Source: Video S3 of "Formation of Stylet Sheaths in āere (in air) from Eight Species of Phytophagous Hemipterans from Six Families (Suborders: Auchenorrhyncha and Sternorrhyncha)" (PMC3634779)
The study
Plant-feeding hemipteran insects push a bundle of needle-like mouthparts (stylets) into plants and secrete saliva; in plant tissue, some of it hardens into a tube around the stylets, the stylet sheath. The authors cage several species in 'mock feeding chambers': Petri dishes sealed with one thin membrane, with air and no diet or plant tissue beyond it.

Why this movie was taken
It is the example for the whitefly Bemisia tabaci biotype B, with clear kitchen plastic wrap as the membrane. Live action was filmed by inverted light microscopy, without stain or fluorescent marker. The insect's side of the membrane is called the flange face; the opposite side, reached only by the stylets, is the sheath face. White dust-like particles on the flange face are cuticular secretions. The file also contains title and credit cards and scanning electron micrographs; one carries a printed 2.00 µm scale and x20.0k magnification. Playback speed and elapsed time are not stated.

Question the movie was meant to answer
What do the whitefly's stylets and saliva do when it probes through a membrane into air?

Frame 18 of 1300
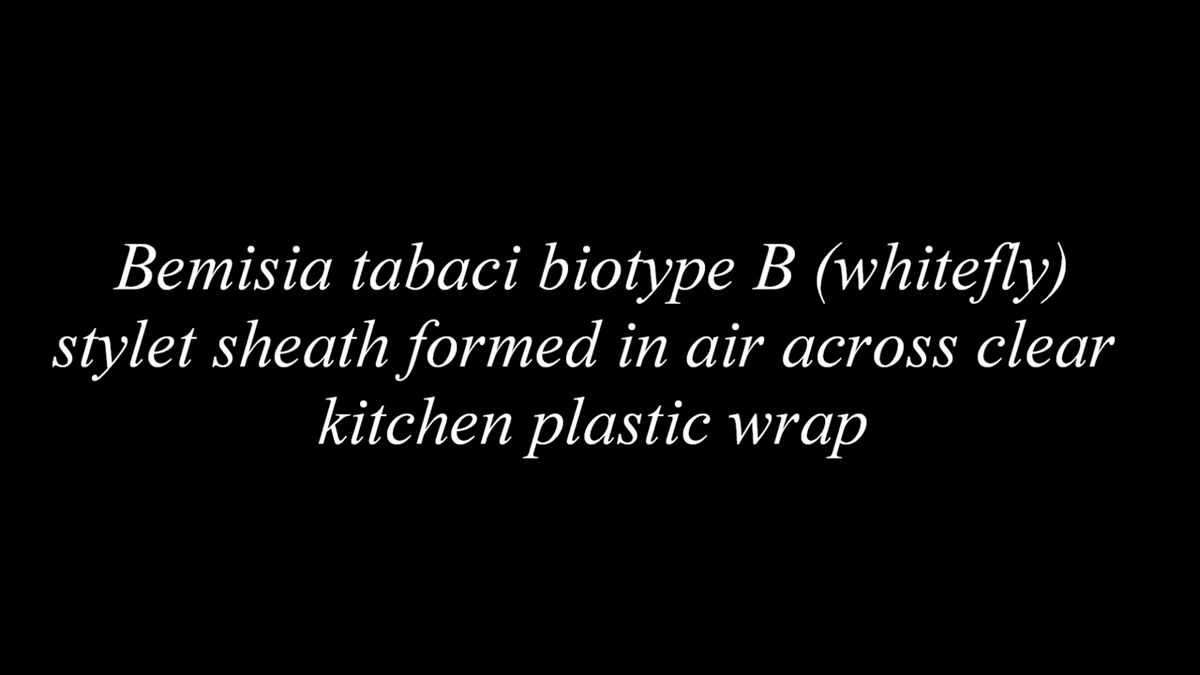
The system is a whitefly's feeding apparatus, a flexible bundle of needle-like stylets supplied by the salivary glands. In whiteflies and related hemipterans, two outer mandibular stylets enclose two maxillary stylets, which interlock to form a food canal and a separate, finer salivary canal. Muscles in the head drive the bundle out through the guiding labium. In plants, whitefly stylets thread mostly between cells toward the phloem, while gelling saliva released at the tip sets around them as a sheath that probably braces the stylets and seals the path. Work on aphids points to cross-linked sheath proteins, with oxidation and disulfide bonds suggested in the hardening.

Here the insect must pierce plastic wrap and enter air, with no cell walls, sap or diet beyond. That separates what stylets and saliva can do by themselves from what plant tissue contributes: whether saliva still comes out, sets, and takes a tube shape without a surrounding mould, and how its release is tied to stylet movement.

No biological activity is visible yet. The opening card names *Bemisia tabaci* biotype B and announces a sheath formed in air across the membrane, so the outcome is stated, but how the insect builds it remains to be seen.

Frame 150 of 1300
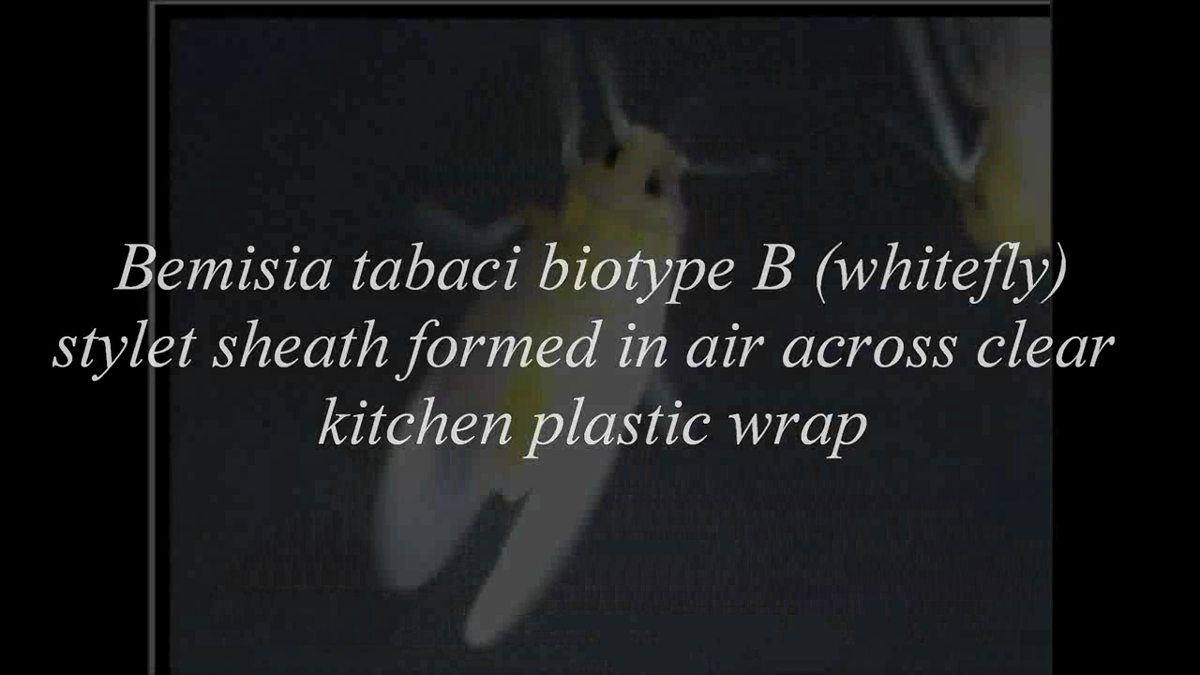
The system is now visible as a whole animal: an adult whitefly, with part of a second insect, probably another whitefly, at the edge of the view. The title is still dissolving into this picture, so the insect's appearance is an edit, and nothing yet shows it moving or probing.

The head, eyes and legs are exposed, and the pale wings are partly parted beside the abdomen. An inverted microscope looks up through the film, so this is probably the insect's underside, the side that carries the mouthparts. In whiteflies the labium arises from the rear underside of the head and is pressed against the surface while the stylets slide out through it, so a probing adult can look like a resting one. No labium can be made out yet, which may only mean that its tip lies nearer the film than the plane in focus. Adult whiteflies also spread wax from abdominal plates over body and wings, the likely source of the white particles expected on the flange face. Stylet entry and saliva release remain untested here.

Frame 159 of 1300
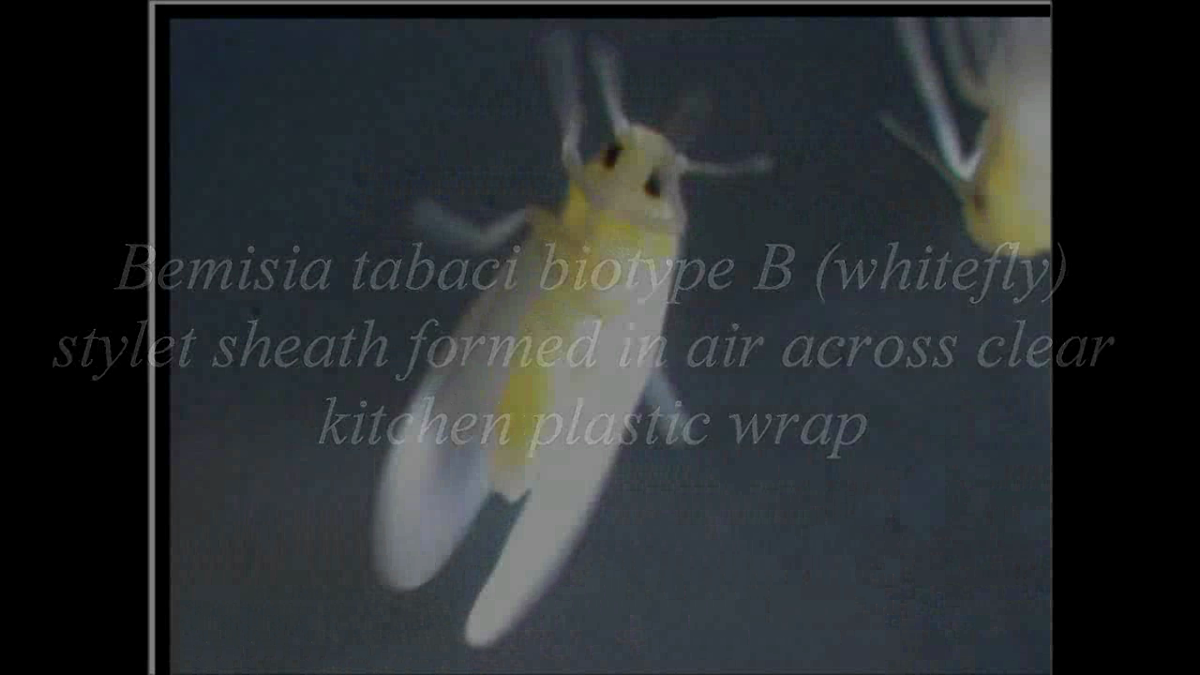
The whitefly keeps the same stance throughout this short interval, with its legs, antennae and parted wings all in place. The picture clears only because the title is fading, so the insect's brightening is not a response. Stillness would suit a settled, probing adult, since the muscles that push the stylets lie inside the head and can work while the body stays put. A resting insect would look the same over so few frames, however, and the labium, probably out of focus closer to the film, cannot yet be seen.

The clearer view shows the pigmented abdomen between pale, opaque wings, which fits the wax coating expected of an adult. In life, this body is built on phloem sap, a sugar-rich diet poor in essential amino acids that whiteflies supplement through bacterial symbionts. Reaching that sap is what the stylets and sheath saliva normally serve, but neither is visible yet.

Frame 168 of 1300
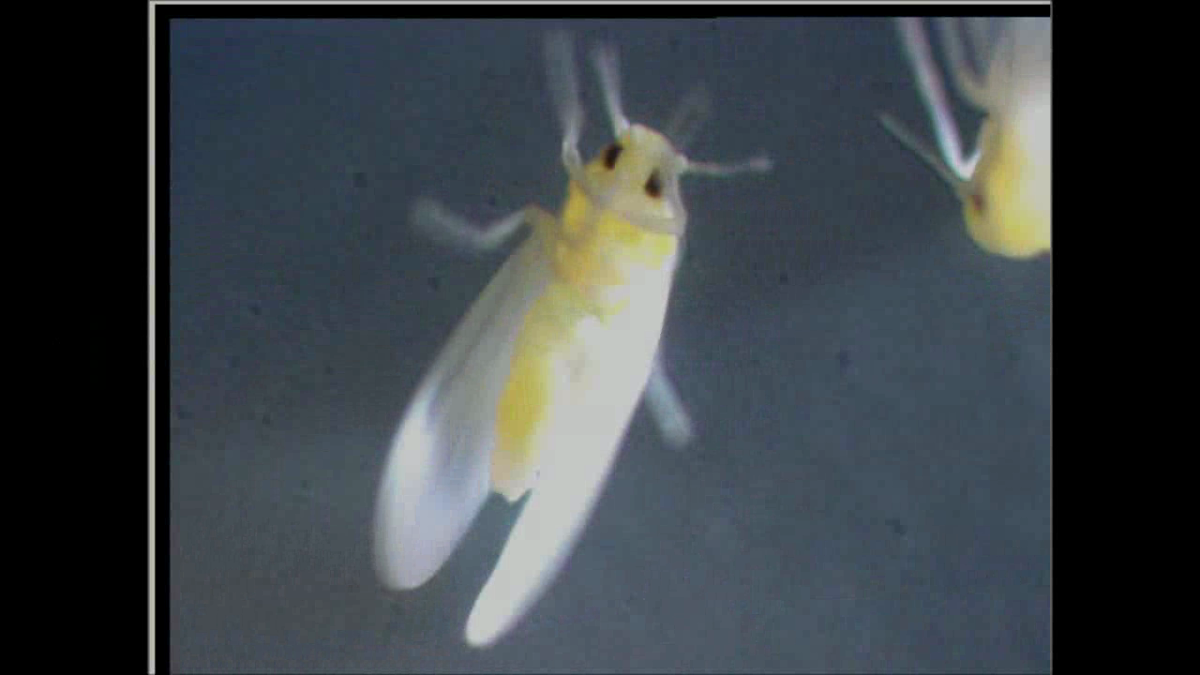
The whitefly shows no change in posture: the antennae, legs, wings and abdomen tip hold their positions, as does the neighbouring insect, while the last of the title fades. Such stillness could mean a resting or a settled, probing insect; over so few frames it is weak evidence for either.

The now-clear view does show an intact adult standing on outstretched legs whose ends fall out of focus while the head and eyes are sharp, so the feet lie at a different depth, as they would on a film below the body. In a probing whitefly, that stance probably steadies the head while protractor muscles advance the stylets in short strokes, with the labium pressed against the surface as a guide. Any such contact would lie in the same unfocused plane as the feet, so it cannot be read here. Whether the stylets have crossed a membrane, and whether saliva has been released, can only be judged from a plane at or beyond the film.

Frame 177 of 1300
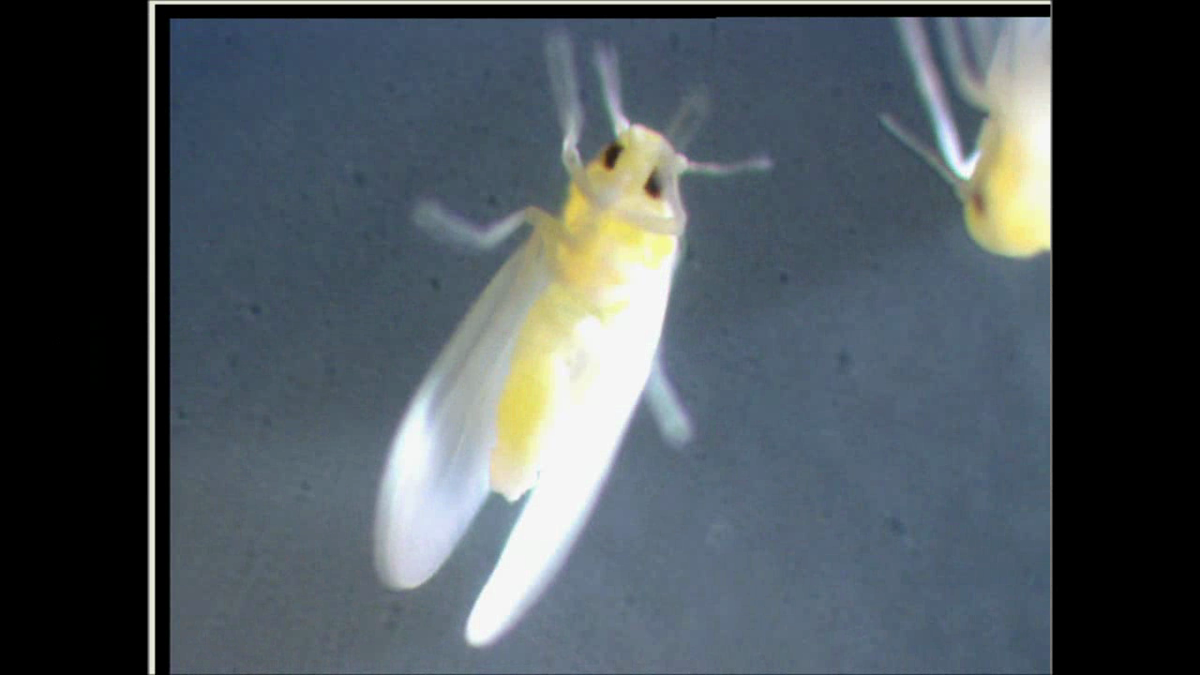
The whitefly does nothing new here: its legs, antennae, wings and abdomen tip keep their positions, and so does its neighbour. The brightening is shared by the whole picture as the fade-in finishes, so it does not reflect wax being added or any change in the body. Stillness this brief cannot be read as settled probing.

The head and eyes are in focus while the feet are not, so the view is set on the body and not on the plastic the feet stand on. A pale, limb-like band crosses behind the head, more like a leg base or part of the thorax seen from below than anything on the back. No labium or stylet can be made out at this depth. The animal that would drive the stylets and supply the saliva has been introduced, but neither has yet been seen at work.

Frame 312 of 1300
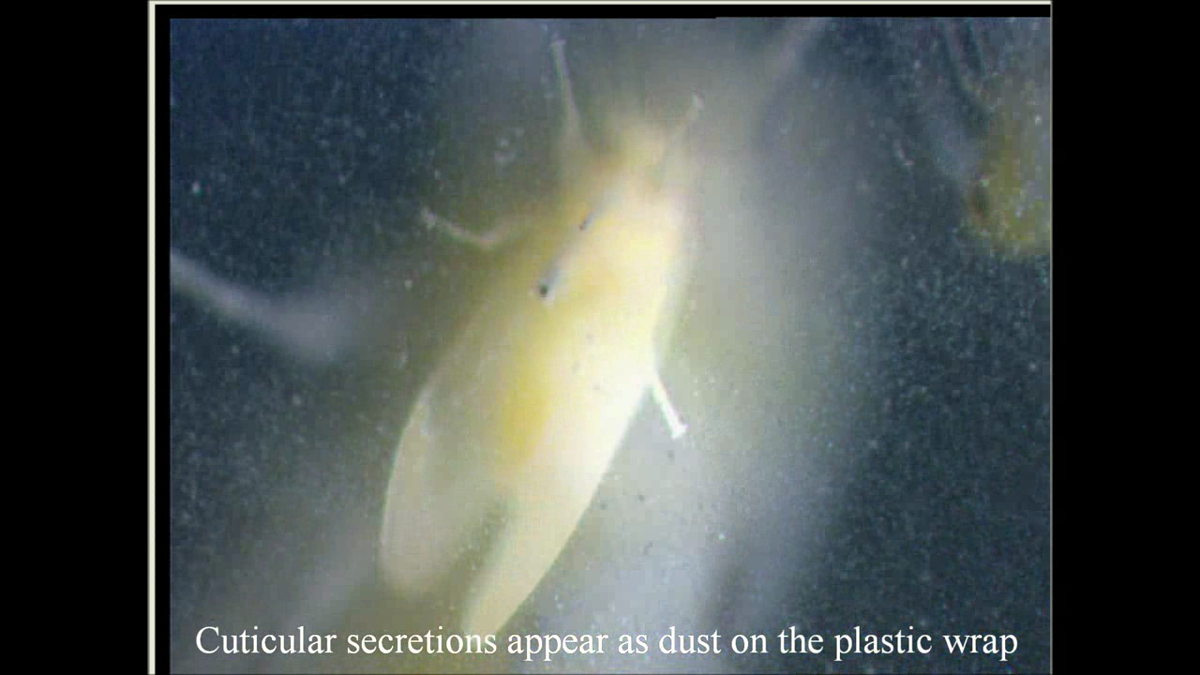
The whitefly is standing on the plastic wrap with its labium, the jointed guide for the stylets, brought down to the surface. As focus moves from the body to the membrane, the eyes blur while the feet and the labium's dark tip, which points back from the head beneath the thorax, come into focus. That closely shared depth suggests contact, the position needed for probing, but no stylet or saliva is visible yet. The insect is seen from its underside, through the wrap.

White particles sharpen with the feet, placing the cuticular secretions on the flange face; they are revealed here, not newly shed. In whiteflies, the hind legs scrape wax from abdominal plates, breaking it into curved particles a few micrometres across that then coat the body (PMC11303819), so these are probably fragments shed from the insects' coating.

The feet stay planted throughout. The second, lower labium tip at the end belongs to a dissolving shot, so the labium has not lengthened.

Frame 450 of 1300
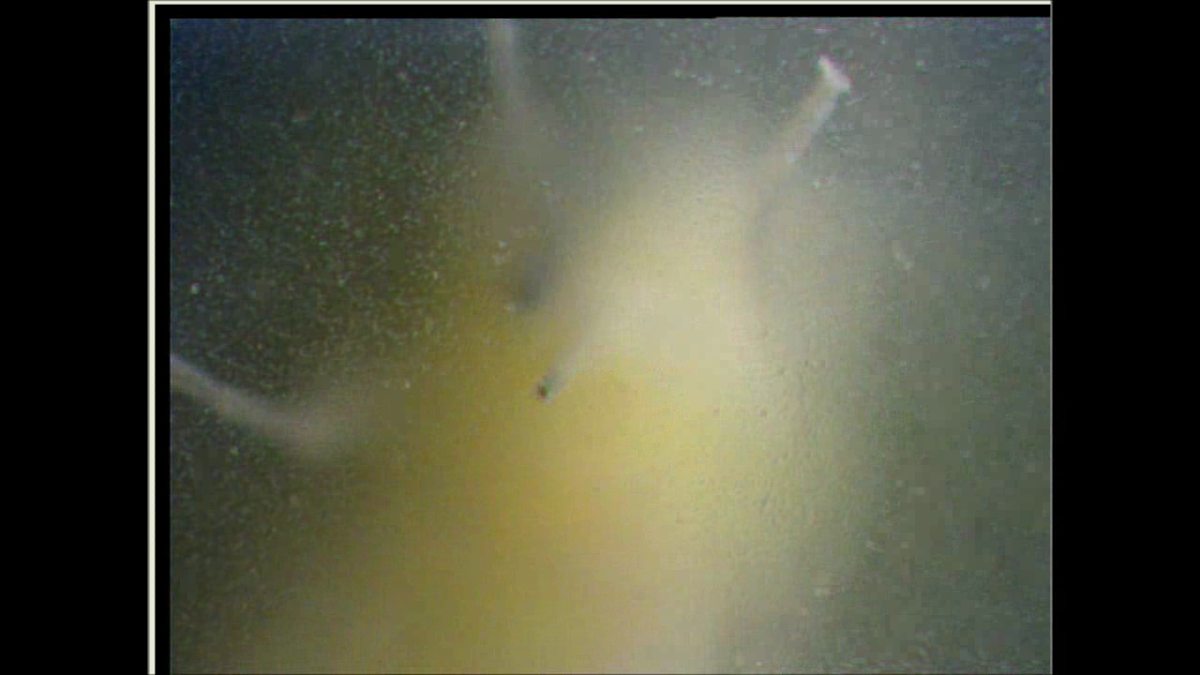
The whitefly holds its labium on one spot of the plastic wrap, as a probing insect must if its stylets are to enter through a single point. In this closer view the dark labial tip and the feet drift, but the wax particles drift with them by the same amount, so the view moved and the contact did not slip. The legs are spread as they were in the wider view, so this is probably the same insect. In whiteflies the labium stays outside as a guide, while head muscles advance the stylets through its tip.

A tiny pale fleck sits just outside the labial tip and keeps that place as the view drifts. It dulls when the light falling on the insect changes, so it is probably a reflection. Saliva already pushed through the film would lie here, beside the opening the stylets leave by, but a wax fragment would look the same at this size, so penetration remains unproven.

Focus then appears to pass through the film: the wax softens and a fine pebbled relief sharpens, probably the sheath face of the plastic. That relief is spread widely and not centred on the labium, so it is unlikely to be saliva. The second dark, blurred tip at the end belongs to a dissolving shot.

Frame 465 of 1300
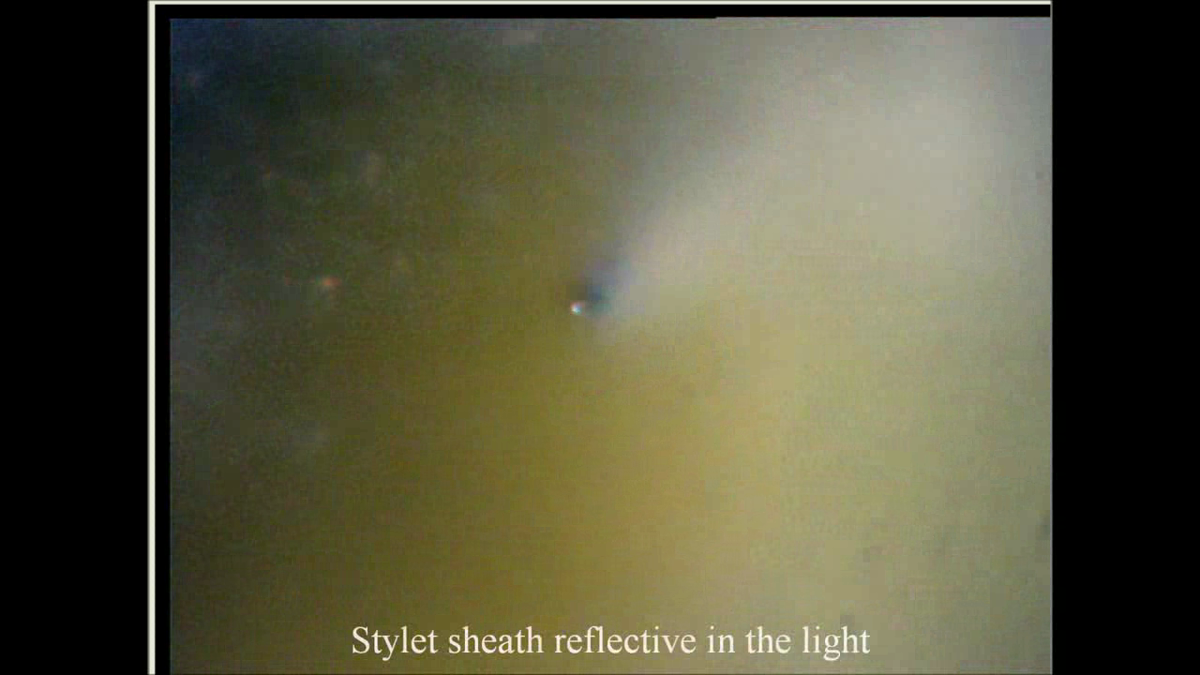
The whitefly has apparently pushed its stylets through the plastic wrap and released saliva into the air beyond, since a small, crisp glint now sits right beside its blurred labial tip. The caption identifies this glint as the stylet sheath. The wax and feet are soft or out of view here, so the glint probably lies in a plane past the flange face, on the side only the stylets can reach. It occupies the same place beside the tip as the pale fleck in the previous, lower-magnification view, so that fleck was probably the same saliva and the insect had already penetrated by then.

The glint fits a smooth, curved saliva surface meeting air, perhaps rounded by surface tension, but it cannot show whether the saliva is still liquid or has already gelled. Stylets and sheath also cannot be told apart at this size, partly because the structure probably points toward the viewer.

The sheath was not seen forming: the dissolve brings in a closer shot in which it is already complete enough to shine, so nothing here dates its release.

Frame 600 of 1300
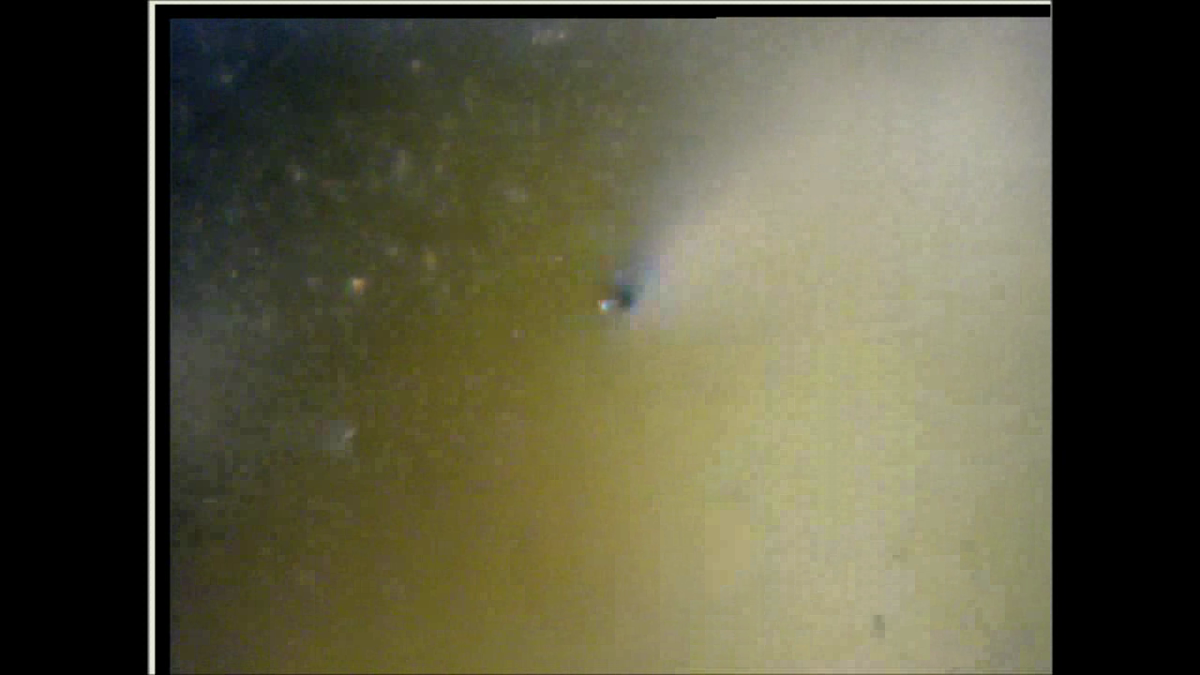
The whitefly keeps its mouthparts at the same site, and the saliva structure beside the labial tip neither visibly grows nor moves. After a small early shift of the view shared by glint, labium and surrounding specks, all hold their relative positions, and the glint is about as bright and compact at the end of the shot as at the start whenever it is in focus.

The focus changes show where it stands. When the film's specks and the dark labial tip sharpen, the glint spreads into a dim, pale disc and loses more than half its contrast; when they blur again, it shrinks back to a crisp point. The glint therefore lies at a different depth from film and labial tip. The labium's shaft does not sharpen when the glint does, as it should if focus had moved back toward the body, so the glint most likely stands off the film on the air side.

A compact deposit that does not run along the plastic would suit saliva that has begun to gel, but a small liquid bead held by surface tension could look the same. The end-on view would also hide slow lengthening or tiny stylet strokes, so whether secretion is still under way remains open.

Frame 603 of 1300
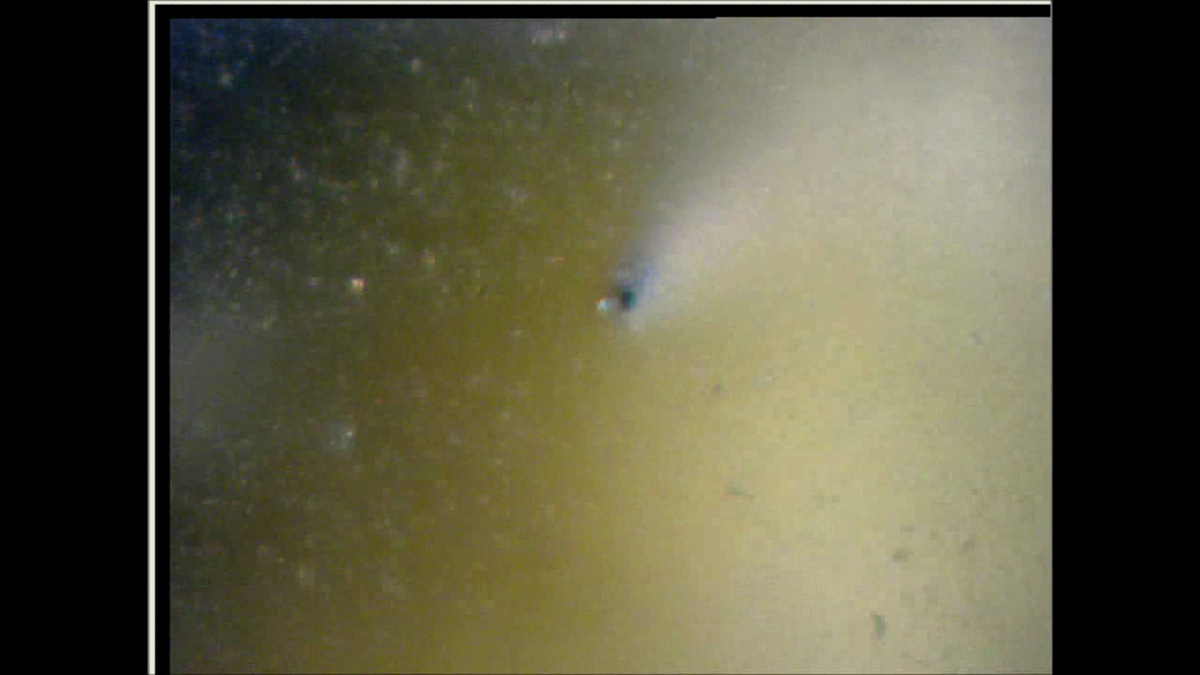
The whitefly's mouthparts and saliva deposit do not move: the labial tip stays at its probing site with the glint beside it. What changes is depth of focus. The labial tip darkens and tightens and specks emerge across the film, while the glint begins to widen and dim. This is the exchange seen earlier in the shot, so the deposit is not dissolving or being withdrawn; it stands off the plane of the film that is now coming into focus. Over only three frames, this cannot tell a pause in secretion from slow secretion, or gelled saliva from a small liquid bead.

The specks that now stand out well away from the labium are not newly released saliva. They emerge together, and some were already faintly present, so they are probably wax fragments or marks on the plastic. Saliva should instead appear where the stylets exit, because the salivary canal opens near their tips. The glint remains the only candidate there, consistent with delivery at a single puncture.

